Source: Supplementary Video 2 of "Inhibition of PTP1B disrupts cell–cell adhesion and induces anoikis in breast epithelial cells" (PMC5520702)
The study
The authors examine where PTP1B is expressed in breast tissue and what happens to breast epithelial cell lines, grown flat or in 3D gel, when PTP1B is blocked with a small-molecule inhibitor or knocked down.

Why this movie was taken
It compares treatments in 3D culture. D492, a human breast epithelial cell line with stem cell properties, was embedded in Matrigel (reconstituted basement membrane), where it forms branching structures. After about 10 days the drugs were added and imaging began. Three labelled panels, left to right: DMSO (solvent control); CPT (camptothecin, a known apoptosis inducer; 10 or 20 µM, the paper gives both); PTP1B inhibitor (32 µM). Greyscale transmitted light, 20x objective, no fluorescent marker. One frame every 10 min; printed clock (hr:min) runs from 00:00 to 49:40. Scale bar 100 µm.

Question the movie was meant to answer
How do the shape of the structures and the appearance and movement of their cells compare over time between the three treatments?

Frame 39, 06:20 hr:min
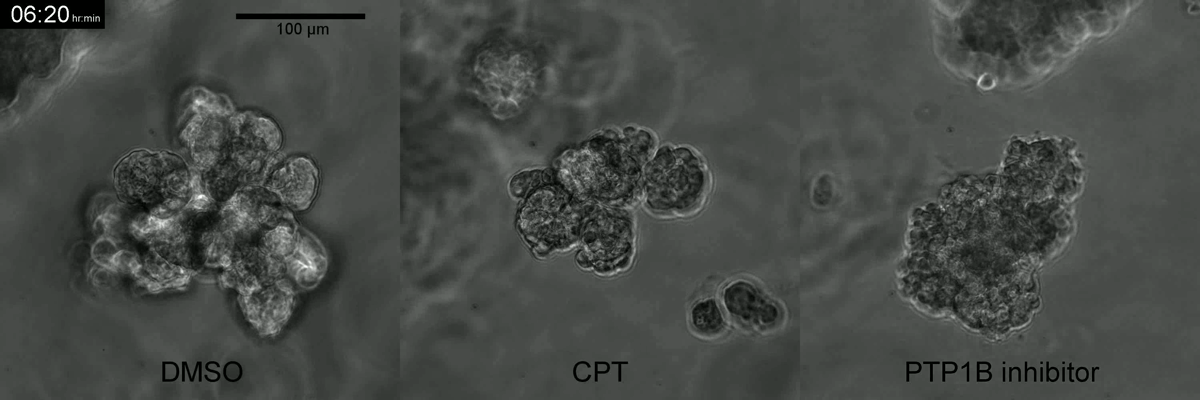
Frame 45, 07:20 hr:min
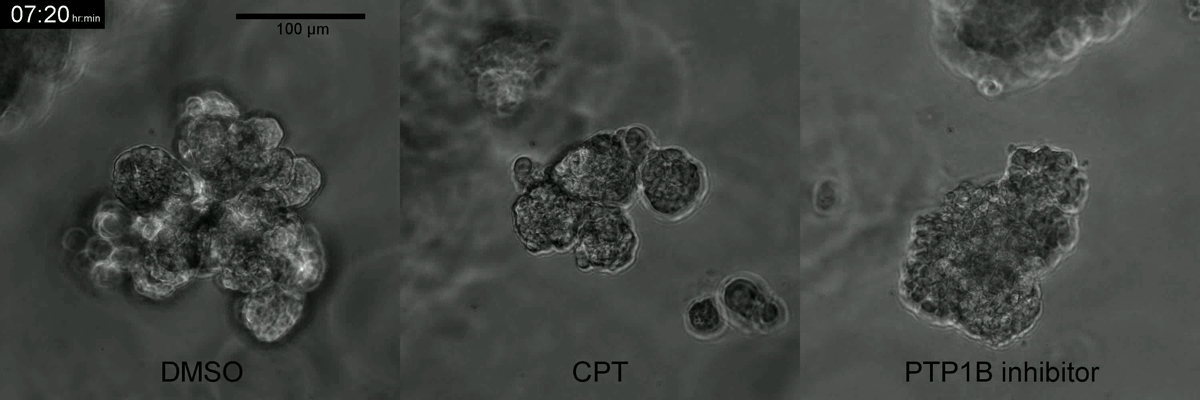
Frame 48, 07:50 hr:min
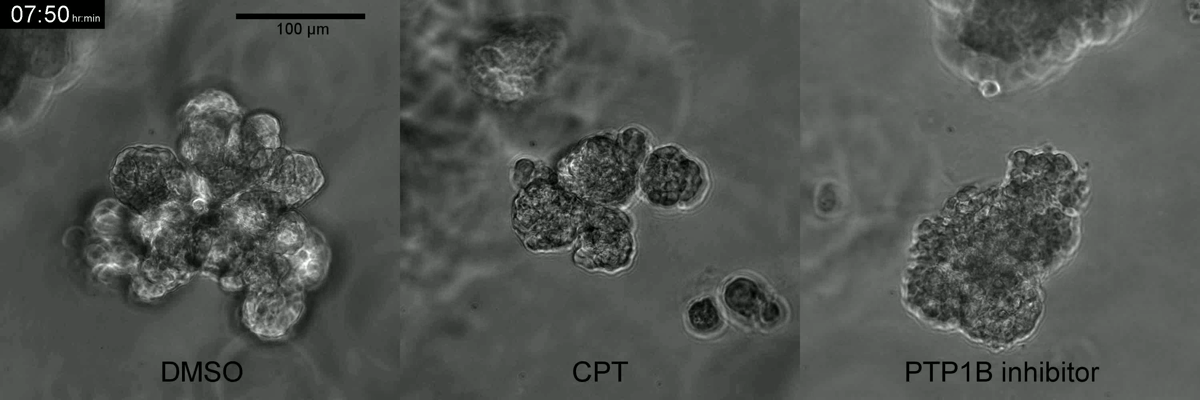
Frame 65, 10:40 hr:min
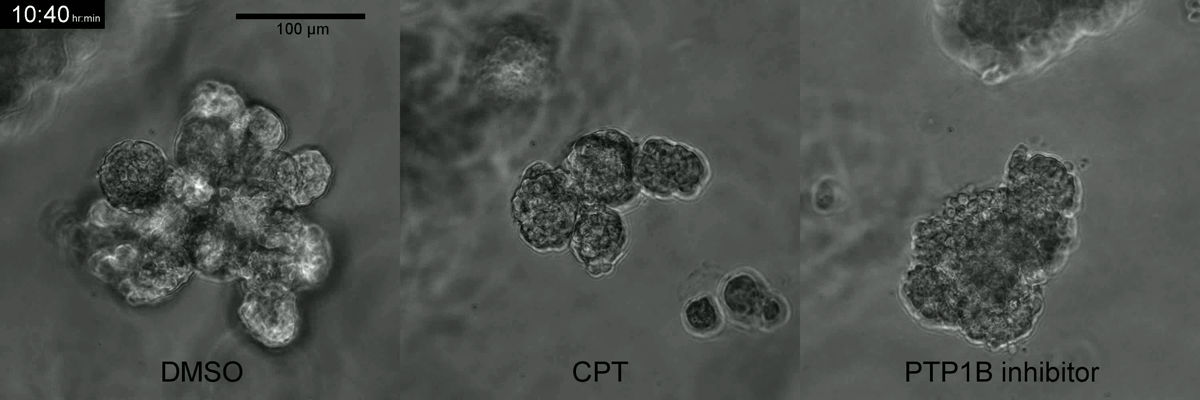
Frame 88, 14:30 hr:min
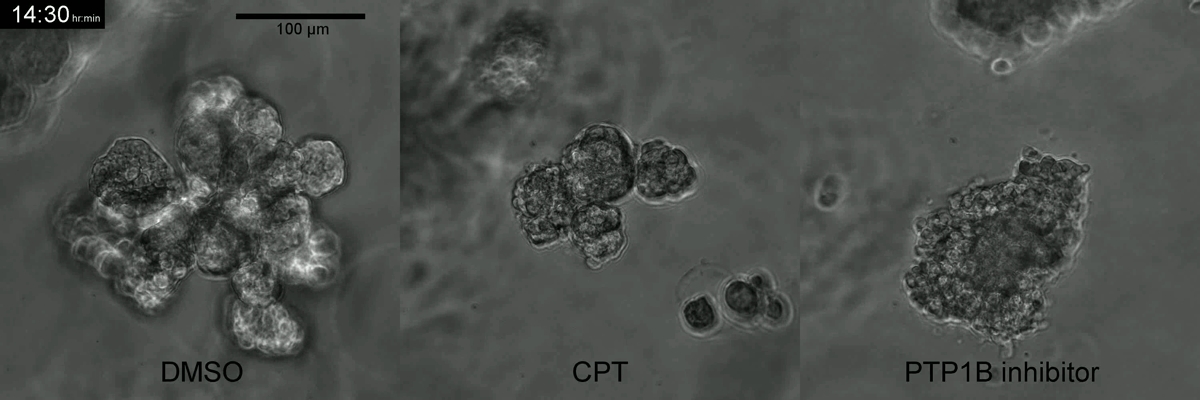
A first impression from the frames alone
A thin spherical shell forms around a compact cell clump and persists to the end. Seen: small bodies swell at the cluster edge from about 05:30. At 06:10-06:20 the cluster splits, and a pale thin-walled sac appears beside one dark body. By about 12:40-17:00 the sac is a smooth round shell, clearly wider than the eccentric body inside, and it keeps its form to 49:40. Established: apoptotic blebs usually change or collapse within minutes to hours, and epithelial acini secrete a basement membrane. Inference: a shell lasting more than 40 h is more like a basement-membrane capsule left by retracting cells, or a sealed blister inflated by fluid pumping, than an ordinary bleb. If it is a capsule, it shows that the matrix coat can outlast cell contact and hold a spherical shape.

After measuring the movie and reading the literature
Dying cells blow membrane bubbles that last days
In a drug-treated clump of breast cells, one thin round bubble swelled from a dying piece over about six hours and kept its outline for the rest of the two-day film; similar bubbles form on dying cells on a flat dish without gel, so it is most likely a swollen cell membrane, though no stain was used to prove it.

What cannot be tested comes first: neither movie has a membrane, dead-cell or laminin marker, so what the wall is made of and why it swells are inferences.

The shell itself is real, and it is one shell. In the small cluster beside the camptothecin-treated structure, granular bodies push out of a cleft at 05:40-06:00; at 06:10 the cluster splits and a pale sac sits by the left piece. By 12:20 it is a thin round wall with a dark body to one side, and its outline lasts to 49:40.

Did cells shrink away from a fixed coat, or did the shell grow? It grew. The wall moves from about 25-28 to 37-38 um from a fixed point in six hours, then levels near 40 um, while the dark body stays at 21.5-22.9 um. The shell is about 47-54 um wide where the fit is good; the lobe it came from was about 25 um. Several early fits and one late fit failed, and slight late shrinkage is possible.

The paper's flat-culture movie gives the comparison. Without Matrigel, about 12 of 20 candidate spheres under camptothecin are clear shells, and about 10 of those 12 remain 9.6 h later (by eye). DMSO has none clear. Three shells were followed: growth took about 10-20 min, 30 min and 3 h; two lasted over 24 h and one deflated to about half. So neither gel nor matrix is needed for the shape or the long life, though long life is not universal and the shell in gel grew more slowly than all three.

The best reading, at about 78%, is membrane ballooning of dying cells. Cleaved caspase-3 is present after camptothecin in 3D, and apoptotic cells elsewhere balloon as they pass to secondary necrosis (PMC5216131). The first reader's sealed blister is supported; active pumping is untested; the matrix capsule is disfavoured but not absurd. In detergent-treated breast acini, round basement-membrane shells do remain and swell briefly (PMC4684506), but by about a sixth in perimeter, not twofold in width. A blister inside a thin coat remains possible (about 12%).

The authors mention blebbing and shrinkage; the shell is faint and unmarked in Fig 3b, and Supplementary Figs 3-6 do not bear on it. What is left as new is small: slow growth and a long-lived outline in a single example. Membrane, dead-cell and laminin stains would settle the wall's identity.

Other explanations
(1) Basement-membrane capsule left by retracting cells: about 8%. For: PMC4684506 shows that round intact basement-membrane shells remain, with cell debris detached, after detergent treatment of breast acini in gel, and swell by osmosis. Against: there the mean perimeter rose only from 195 to 227 um and the acini then shrank back within the experiment; here the shell is about twice the width of its lobe, starts small at a notch, does not coincide with the old outline, and similar shells form with no gel. The whole original cluster, about 1,300 um2 (equivalent to about 41 um), is nearer in size to the shell, but the right half of the cluster did not end inside it. (2) Membrane blister growing inside a thin matrix coat that limits its size or slows it: about 12%, not excluded; it fits the slow, saturating growth, which flat clump C also partly shows (3 h). (3) Optical halo or out-of-focus ring: about 1%. (4) Live lumen with active fluid pumping: about 1%; the body looks condensed, but pumping is untested. The thick-walled, defocused ring late in DMSO looks like a bud or cyst and was not resolved further.

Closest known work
Nearest: PMC5216131 (opened by keyword): uncleared apoptotic cells progress to secondary necrosis with membrane ballooning through caspase-3-cleaved DFNA5/GSDME, seen by time-lapse after etoposide. Same: apoptosis inducer, blebbing then ballooning. Differs: macrophages and 293T, no breast cells in gel, no day-long follow-up in passages read. Nearest to the capsule idea: PMC4684506 (opened by keyword): round basement-membrane shells remain and swell transiently after detergent lysis of MCF10A acini, so the first reader's claim that a matrix coat can outlast cell contact is already published; differs in using detergent and in size and time of swelling. PMC9754625 (opened by keyword): ballooned dead macrophages keep their form when NINJ1 rupture is blocked; differs in pyroptosis and deliberate block. PMC12401683 (opened by keyword): isolated apoptotic bodies lyse in about 3-6 h; outline here lasts longer, but integrity was not tested. PMC6994697 (opened by keyword): persisting large blebs and swelling before rupture in lytic death. PMC8720079 (opened by keyword): GSDME pores in secondary necrosis, no morphology match. PMC10657445 (keyword search, no match). PMC12697764 not opened. Left as new: only the slow growth and long-lived outline of one shell in gel.

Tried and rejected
Unmasked fit locked on to the dark body; a heavier fit returned nothing. Search for further shells in the main movie: none clear, though crowding could hide some. My earlier statement that flat shells form in 5-20 min was too wide: kymographs give 10-20 min, about 30 min and about 3 h. Counts of flat shells are by eye; overlap in crowded areas makes about 8 of 20 candidates uncertain. Frame 600 of Video 1 was excluded, because its CPT panel returns to living cells like those at the start.

